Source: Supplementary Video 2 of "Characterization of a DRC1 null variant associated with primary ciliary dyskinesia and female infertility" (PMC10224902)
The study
The authors examine a woman with clinical signs of primary ciliary dyskinesia (a disease of motile cilia) and unexplained infertility, and her family. They use high-speed video, electron microscopy, exome sequencing and expression tests. She is homozygous for a nonsense variant in DRC1 (c.352C>T, p.Gln118Ter), a gene for a part of the nexin-dynein regulatory complex of the ciliary axoneme.

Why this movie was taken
It is one of four example clips used to describe ciliary beating in the patient. Living ciliated cells were brushed from the nose, placed in Medium 199, kept at 37°C until analysis and filmed on an inverted microscope. Undisrupted, mucus-free clusters were chosen. There is a single panel, with no fluorescent marker or label reported; the colours are not a reporter. Recording was at 300 to 400 frames per second, but the playback rate of this file is not stated. About half of the 555 frames appear to be duplicates. No clock or scale bar.

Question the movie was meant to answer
How do the cilia along this cell edge move, if at all, and is their motion coordinated along the edge?

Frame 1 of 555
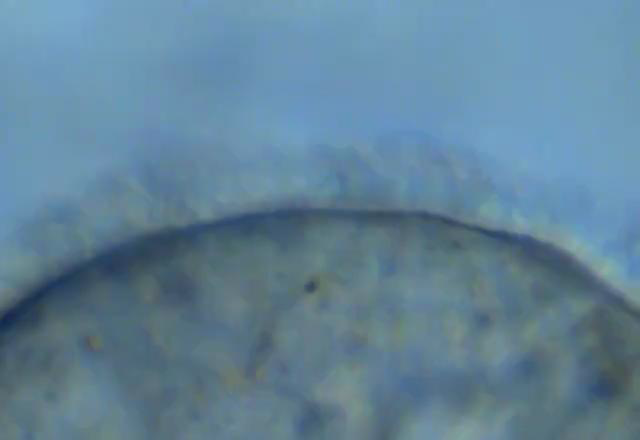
This is the rim of a living cluster of nasal epithelial cells, whose ciliated apical surfaces together form the domed edge. Each cell normally carries a couple of hundred motile cilia, each built on an axoneme of nine outer microtubule doublets around a central pair. Dynein motors slide neighbouring doublets past one another, and the nexin-dynein regulatory complex links the doublets, helping turn sliding into bending and tuning the dyneins. In healthy airway, cilia beat roughly ten times a second in a shared direction, slightly out of phase with their neighbours, so waves sweep mucus along. DRC1 helps assemble this complex; the patient's early stop codon probably removes most of the protein. In other DRC1-deficient patients, cilia often still beat, but with reduced bending, so the movie asks whether these cilia bend at all and whether they do so together.

The cells have built cilia: a fringe stands outside the dark apical border, clearest over the crown and left shoulder, so gross ciliogenesis has not failed here. On the right flank the fringe is fainter, from sparser cilia, a different tilt or simply focus. The cell bodies look intact and granular. One frame cannot separate beating from stillness, and individual shafts are too poorly resolved to judge their bending.

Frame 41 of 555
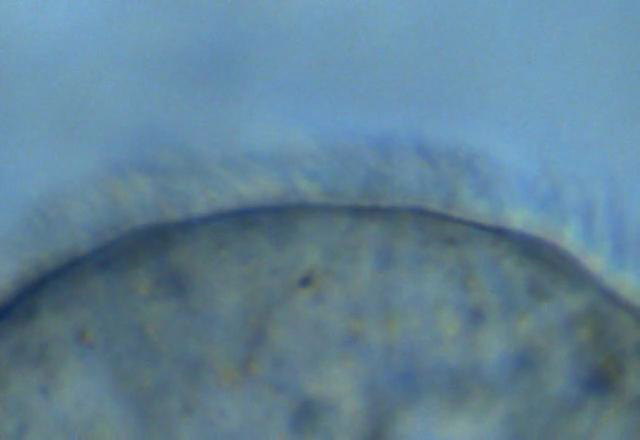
The cilia are motile and complete a full swing. Those on the crown stand steep, tips slightly toward the right flank, until about frame 9, slant toward the left shoulder by 15, stand again by 29 and slant once more by 38. Their tilt changes by roughly 70 degrees against an apical border that moves far less, so dynein-driven beating persists despite the DRC1 variant. The slant begins on the crown's shoulder side and reaches its flank side two to six file frames later, a first hint of a phase delay between neighbours. Distinct, nearly upright shafts now stand on the right flank, so its earlier faintness reflected posture or focus, not sparse cilia.

The slant repeats after about 26 file frames. Granules and border rock together every 20 to 23, over about a tenth of the fringe's height, probably because the cilia's push on the fluid moves the cluster. The unknown playback rate rules out a beat frequency. Losing doublet linkers could still leave a shallow, stiff bend; individual shafts are too blurred to tell.

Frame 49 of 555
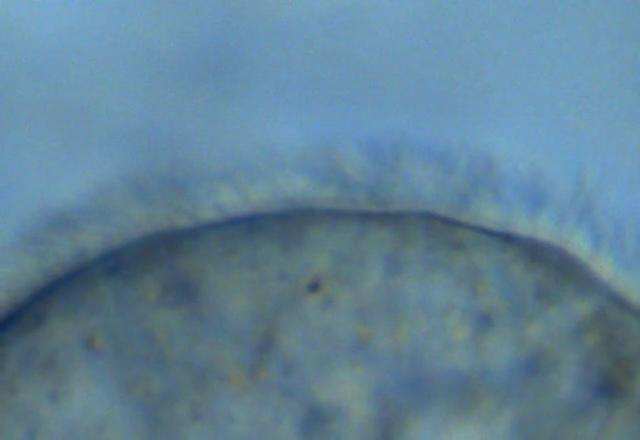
Neighbouring patches of cilia are now in different postures, so the edge moves out of phase rather than as one sheet. On the left shoulder the cilia fold down toward the border: their reach falls by about a tenth, even measured from a border that itself sinks, and the slanted streaks on the outer shoulder lie flatter. Over the same frames the cilia on the crown's flank side begin to steepen, the upright shafts of the right flank lose their even alignment and become tilted tufts, and tips fill the gap between crown and flank.

Dyneins are therefore still driving the cilia through their cycle. Tilt from the base and bending along the shaft would look alike here, so this does not show that the axonemes curve normally.

Phase differences could come from a metachronal wave or from patches beating independently; a steady direction of spread over several cycles would separate them. The granules and border drift together, so the cluster is moving bodily, probably pushed by ciliary thrust or carried by fluid.

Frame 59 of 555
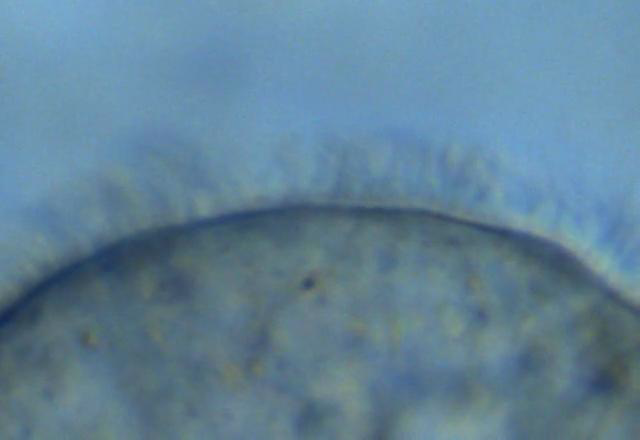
The cilia on the left shoulder reverse their swing, rising from their folded posture while those on the right flank go down. Shoulder tips gain about a quarter in reach above the border, and the low streaks become steeper, separated tufts. Cilia over the crown also steepen, whereas the long shafts on the flank give way to shorter, tilted ones. The dyneins are thus carrying these cilia through both directions of a cycle, although which half is the power stroke is unclear.

The lifting starts on the crown's flank side, already upright by about 51, and takes in its shoulder side by 55, while the shoulder lifts between 53 and 59. This is the reverse of the order in which the crown slanted earlier, so cilia on the crown's flank side seem to stay upright longer; it does not yet show a metachronal wave running one way.

The granules and border shift toward the left shoulder from 53 onward as the tips swing toward the flank, and did the same during the crown's lift near 29. That fits recoil from cilia sweeping fluid the other way. Shaft bending remains unresolved, so a stiff beat caused by DRC1 loss is still possible.

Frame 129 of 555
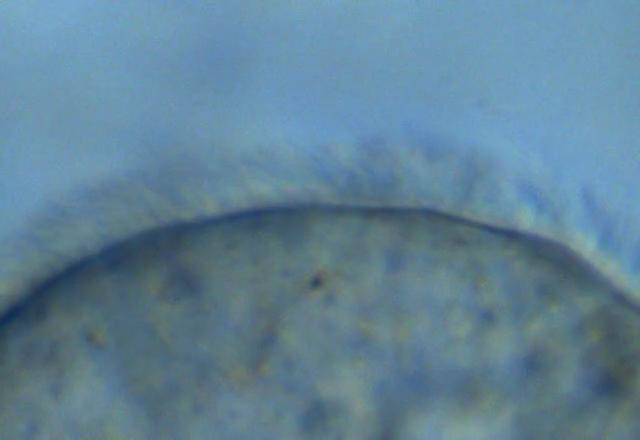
The cilia keep cycling, without any visible stall in either posture, so dynein activity in these DRC1-variant axonemes is sustained. The left shoulder stands in raised tufts at frame 59, flattens, and is tufted again near frame 94. It ends combed low and even, with its streaks slanting away from the crown, while longer, distinct shafts on the right flank lean toward the crown. The two regions therefore share a rough beat axis but not a phase.

From about frame 69 the whole field, cell bodies included, jumps every few frames between short smooth stretches. Recorded images are probably missing at these jumps, so intervals between postures no longer measure the beat, and the order of events across a jump cannot be trusted.

The granules and border still shift back and forth, which favours rocking by ciliary force over simple drift. Whether the shafts bend normally remains unresolved.

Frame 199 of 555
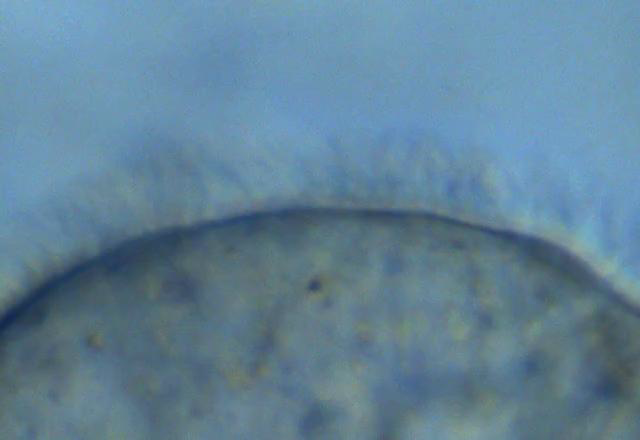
The cilia keep beating, and the edge now divides into alternating patches. The left shoulder, combed low at frame 129, is partly raised but still slanted at 152, low and streaked again at 187, then stands in separated tufts at 199, its tips reaching much farther from the border than at 187. Dyneins in these DRC1-variant axonemes can therefore still move cilia through a large change in posture, but jumps in the playback hide how quickly.

At frame 199 the inner shoulder and the flank side of the crown both stand tall, with shorter cilia between them. Such crests and troughs would suit a metachronal wave, in which each cilium lags its neighbour, but no crest can be followed steadily along the edge, so local patches with differing phases remain possible.

The right-flank shafts lose their clear lean and become fainter and more upright, through posture or focus. Shaft curvature is still unresolved.

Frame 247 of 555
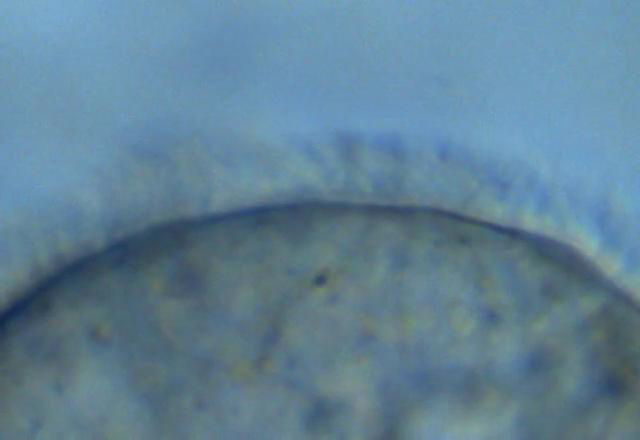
The shoulder cilia keep alternating between two postures: they stand in raised tufts at 199, 223 and 247 and lie lower and slanted at 215 and 239. Dyneins therefore go on driving them through both halves of the cycle. The playback jumps more than a dozen times in this stretch, so the even spacing of these views need not be a beat period, and it cannot show whether fold or rise is faster.

The crown keeps a different phase. At 239 its cilia stand tall directly beside the flattened shoulder, leaving an abrupt step. By 247 the shoulder has risen and tips fill the junction between crown and right flank, which was sparse at 199. The shoulder therefore returns to a similar posture while the junction does not, suggesting local coordination with imperfect locking between patches. A curved edge on the crown tuft at 239 could be bent shafts or overlapping ones, so normal bending remains unproven.

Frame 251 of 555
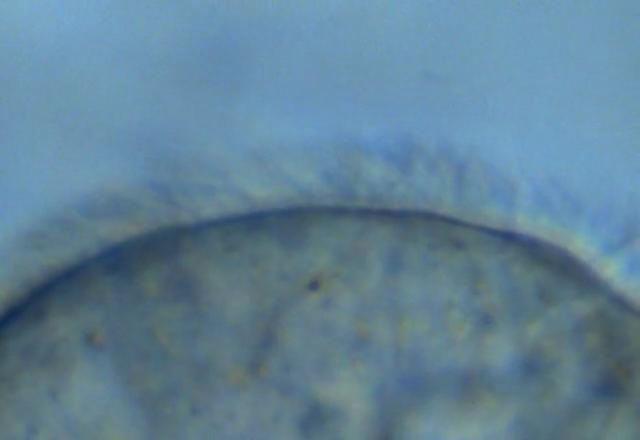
The shoulder cilia are next seen folded, while the crown cilia stay tall. The edge changes little up to frame 249; at 250 the inner shoulder fringe is lower by about a quarter and its streaks slant with tips away from the crown, and 251 adds little. Granules and border jump in the same step, so recorded images are probably missing between 249 and 250, and the fold's abruptness says nothing about stroke speed.

The tallest crown tuft now lies nearer the right flank, where separate shafts appear, but overlapping tufts could mimic a travelling crest. The cluster ends up displaced toward the shoulder, but without the missing images this cannot be matched to one swing as recoil. Dynein-driven swing is clear; normal axonemal curvature is not.

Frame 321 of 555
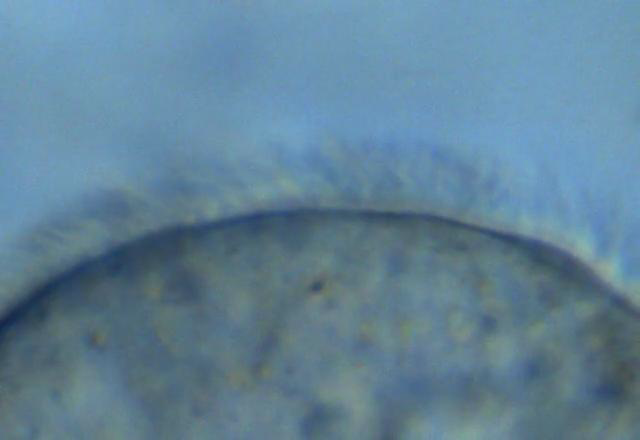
The shoulder cilia are still cycling: at 274 they stand in steeper, darker tufts, and by 321 they are again slanted, tips away from the crown, beside a taller crown. Dyneins therefore continue to drive both postures, although jumps in the playback prevent counting the beats between these views.

The right flank does not repeat with the shoulder. Its cilia were short and tilted at 251, but now stand longer and nearly upright. The crown tuft also ends abruptly above a sparse junction at 263 and 274, whereas tips run continuously down onto the flank at 298. Neighbouring patches thus seem to keep only a loose phase relation, which weakens, without excluding, a steady metachronal wave.

One long flank shaft at 263 looks slightly curved near its tip, but overlapping shafts could produce this, so normal bending remains unproven. The border rocks with little net drift.

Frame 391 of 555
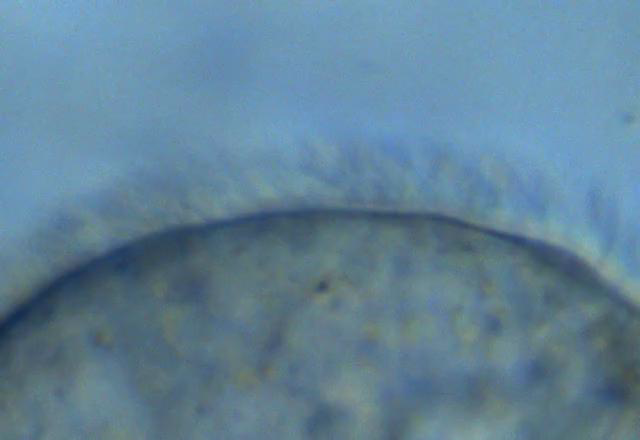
The shoulder cilia are still beating. They rise from the slanted posture into tufts by 333, look largely raised in the views through 368, are combed low with tips away from the crown at 379, then partly lift again by 391. Those raised views need not mean a pause, because the playback jumps about twenty times here and may happen to land on similar postures.

The crown and flank keep changing their relation: the crown tuft ends abruptly at 333 and 344, whereas separate tufts bridge the junction by 379 and 391. Loose local coordination fits best, with no wave that can be tracked across the jumps.

The cluster keeps rocking and lies farther toward the right flank by 368, a slow displacement on top of the rocking that could come from net ciliary thrust or fluid flow. Shaft bending remains unresolved.

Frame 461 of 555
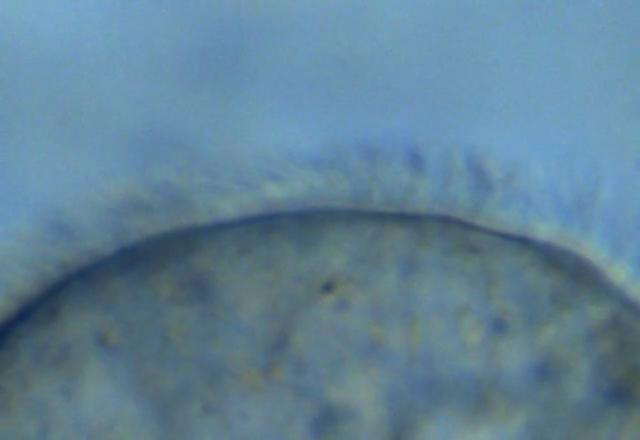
The shoulder cilia keep cycling while the crown cilia stay comparatively tall, so dynein activity in these DRC1-variant axonemes persists without visible decline. The shoulder is slanted and low at 403, raised into tufts by 426, low again at 438, partly lifted at 449, and combed low at 461, with tips away from the crown. Recorded images are probably missing between all of these views, so their spacing is not a beat period.

At 461 the crown tuft ends abruptly above a sparse junction, with faint, nearly upright shafts beyond it on the flank. This step has come and gone before, favouring loosely coupled patches over a steady metachronal wave.

The granules lie nearer the shoulder at 426 and nearer the flank at 438. With jumps between, that difference cannot be assigned to one shoulder stroke; the rocking probably reflects the summed push of many patches. Axonemal bending remains unresolved.

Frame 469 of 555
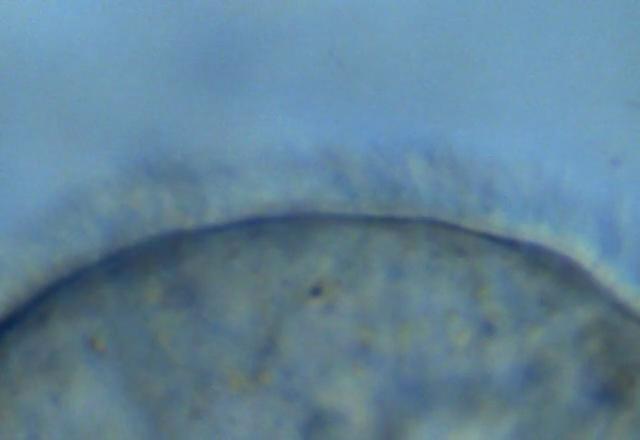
The crown cilia fold after the shoulder has already folded, a sign of ordered phase delay between neighbours. Through 465, a smooth stretch of playback, the shoulder stays combed with tips away from the crown while a similar slant spreads onto the crown, whose shafts stood steep at 461; by 466 it includes the crown's flank side. The opening slants of the crown spread in the same direction.

By 468 the shoulder stands in taller tufts, leaving a paler, shorter zone before a lower, tilted crown. Granules and border jump with this change, so images are probably missing between 466 and 468, and neither the speed of the lift nor its timing against the crown can be read.

The slant order would suit a short metachronal wave from shoulder to crown, but the lift near frame 59 ran the other way, so a single wave direction is not established. Dyneins still drive a large swing; shaft bending remains unresolved.

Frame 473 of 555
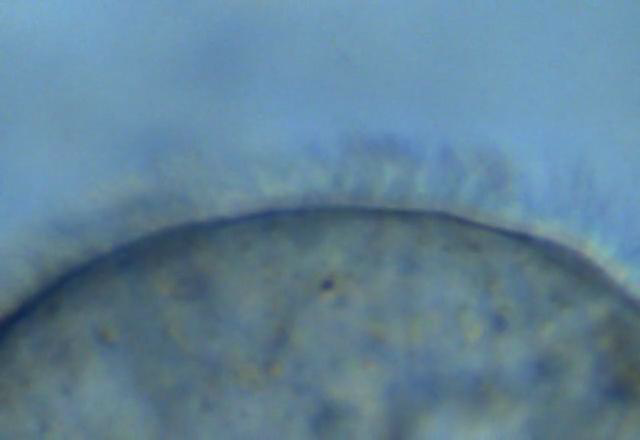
The shoulder and crown cilia are caught in opposite postures twice, which supports a phase difference between neighbouring patches. Through 471 the shoulder stands in raised tufts while the crown slants with tips toward the shoulder. In 472 the shoulder is lower and slanted again, whereas the crown has steepened into taller, separate tufts that end abruptly before the flank.

The whole field jumps between 471 and 472, so images are probably missing there. The exchange itself was not recorded, and the file frames between the shoulder's lift and the crown's do not give a lag or a beat period. A wave passing along the edge and two patches beating nearly in antiphase would both produce these views.

The granules end nearer the flank, but the missing swing prevents calling this recoil from either patch. Dyneins thus move both patches through large swings; the tuft's rounded flank-side edge does not resolve bending of single axonemes.

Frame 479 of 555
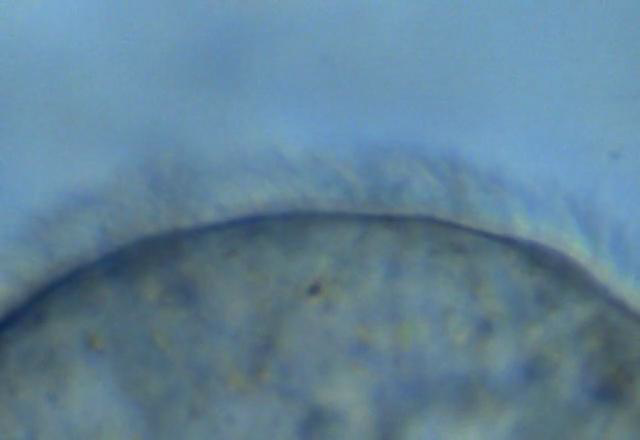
The crown cilia fold again, beginning on their shoulder side. After 474 the slant appears on the inner crown by 475 and deepens there through 478, while the crown's flank side is still upright; by 479 or 480 it covers most of the crown and inclines the flank shafts, erasing the abrupt step between them. The shoulder is combed throughout until 478. This is the same order as in the opening slants and at 461 to 466, so crown cilia nearer the shoulder seem regularly to fold first, as a short metachronal wave or fixed phase differences between cells would give.

At 479 the shoulder stands somewhat steeper, in tufts. Cell bodies and granules jump in that step, so images are probably missing, and neither a full beat's length nor a fast lift can be read from it. The power stroke therefore remains unidentified, and normal axonemal bending is still unproven.

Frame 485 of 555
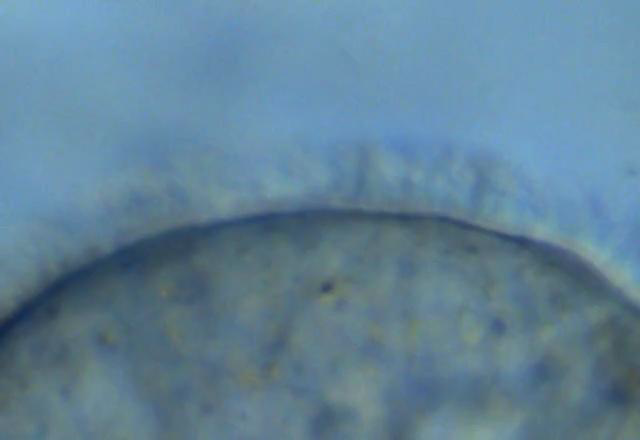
The crown cilia go from slanted to upright. The crown stays slanted toward the shoulder through 483, its tips beginning to separate, and at 484 it stands in steep, distinct tufts. The outer shoulder fringe is then lower and patchier, while the flank's inclined shafts become fainter. Shoulder and crown are again in different phases, much as at 472.

The granules jump toward the flank between 483 and 484 along with the whole field, so images are probably missing and the lift itself was not recorded. File-frame delays between shoulder and crown lifts are therefore not real lags. The repeated pairing of a lowered outer shoulder with an upright crown suggests these patches keep some phase relation, through a short metachronal wave or near-antiphase beating. Separate crown tufts still do not reveal individual axonemal bends.

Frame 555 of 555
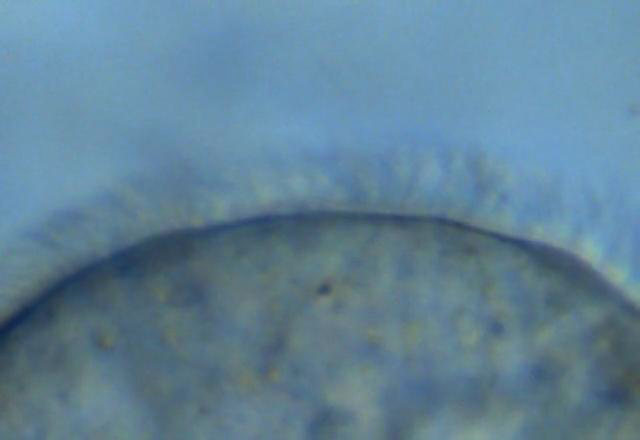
The cilia are still beating at the end of the clip, so dynein activity in these DRC1-variant axonemes lasts throughout without visible decline. The shoulder is combed low with tips away from the crown at 508, partly raised at 520, flatter at 532, tufted again by 543, and combed once more at 555. The crown stays comparatively tall, while the flank shafts come and go and finish nearly upright.

Playback still jumps every few frames, so these changes show that both postures recur but not how regular the beat is. Only the opening, before about frame 69, runs nearly smoothly; there the crown's slant repeated after about 26 file frames and the cluster rocked with a period of about 20 to 24.

The cilia thus move through large swings with local, imperfect coordination. Whether DRC1 loss stiffens their bend remains unresolved here.

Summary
These nasal cells bear motile cilia in which dyneins slide microtubule doublets. The nexin-dynein regulatory complex, which DRC1 helps assemble (PMC8522639), normally links the doublets and helps turn sliding into bending. This patient's early stop codon probably removes most DRC1, but the movie does not measure the protein.

The cilia beat from the opening frames to the end (555), with no visible decline. In the nearly smooth opening, before about frame 69, the crown cilia alternate between upright and slanted toward the shoulder: folding near 9-15, 35-38 and 61-63, and standing by 29 and 51-55. Their tilt changes by roughly 70 degrees. Shoulder cilia fold by 49 and rise by 59. The whole cluster rocks to and fro with a period of about 20 to 24 file frames and, by the end, lies slightly displaced toward the flank. Later the playback jumps every few frames, probably because recorded images are missing. The shoulder still alternates between raised (199, 247, 468-471) and combed (129, 187, 461, 555), but later intervals do not time the beat.

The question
The movie answers partly. The cilia clearly move, through large, repeated swings. Coordination is local and imperfect: neighbours lean together (129), while shoulder and crown often differ in phase (239, 471, 472, 484). Within the crown, the slant usually starts on the shoulder side and reaches the flank side later (9-15, 35-38, 461-466, 475-480). The lift at 50-59 ran the other way, so this is phase-ordered beating but not proof of one travelling wave. If the opening images were consecutive at 300 to 400 per second, its 20 to 24 distinct images per cycle would mean about 12 to 20 beats per second; missing images would make this lower. Healthy nasal cilia average about 10 to 13 (PMC7545929). Single shafts are too blurred to judge bending, so a stiff beat, as reported in another DRC1-deficient patient (PMC13177200), is neither shown nor excluded.

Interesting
First, cilia on the crown's shoulder side slant first but stand up no earlier, so those on the flank side stay upright longer. Phase delay through fluid coupling, or cells with different stroke timing, could cause this. Confidence is moderate for the slant order and low for the cause. Kymographs along the edge from the complete original recording, repeated in more viscous medium, would test it.

Second, shoulder cilia fold low while crown cilia more often stay tall. Amplitude, beat-plane orientation or axonemal composition might differ between cells. The difference is fairly clear, its cause uncertain, because viewing angle matters. Side and top views, followed by DRC1 and GAS8 staining and basal-foot orientation in the same cells, could separate these.

Third, in the opening the cluster moves toward the shoulder as the tips swing toward the flank (29-36, 53-61), as recoil predicts, so the cilia probably exert measurable force on fluid. Confidence is moderate. The study's clip of normally moving cilia also rocks, about every 13 file frames, so rocking itself is not a sign of disease; the beat here could be slower, but only if both clips were captured and saved alike. Tracking granules alongside fluid beads, with a reversible dynein inhibitor and known timing, would test both points.

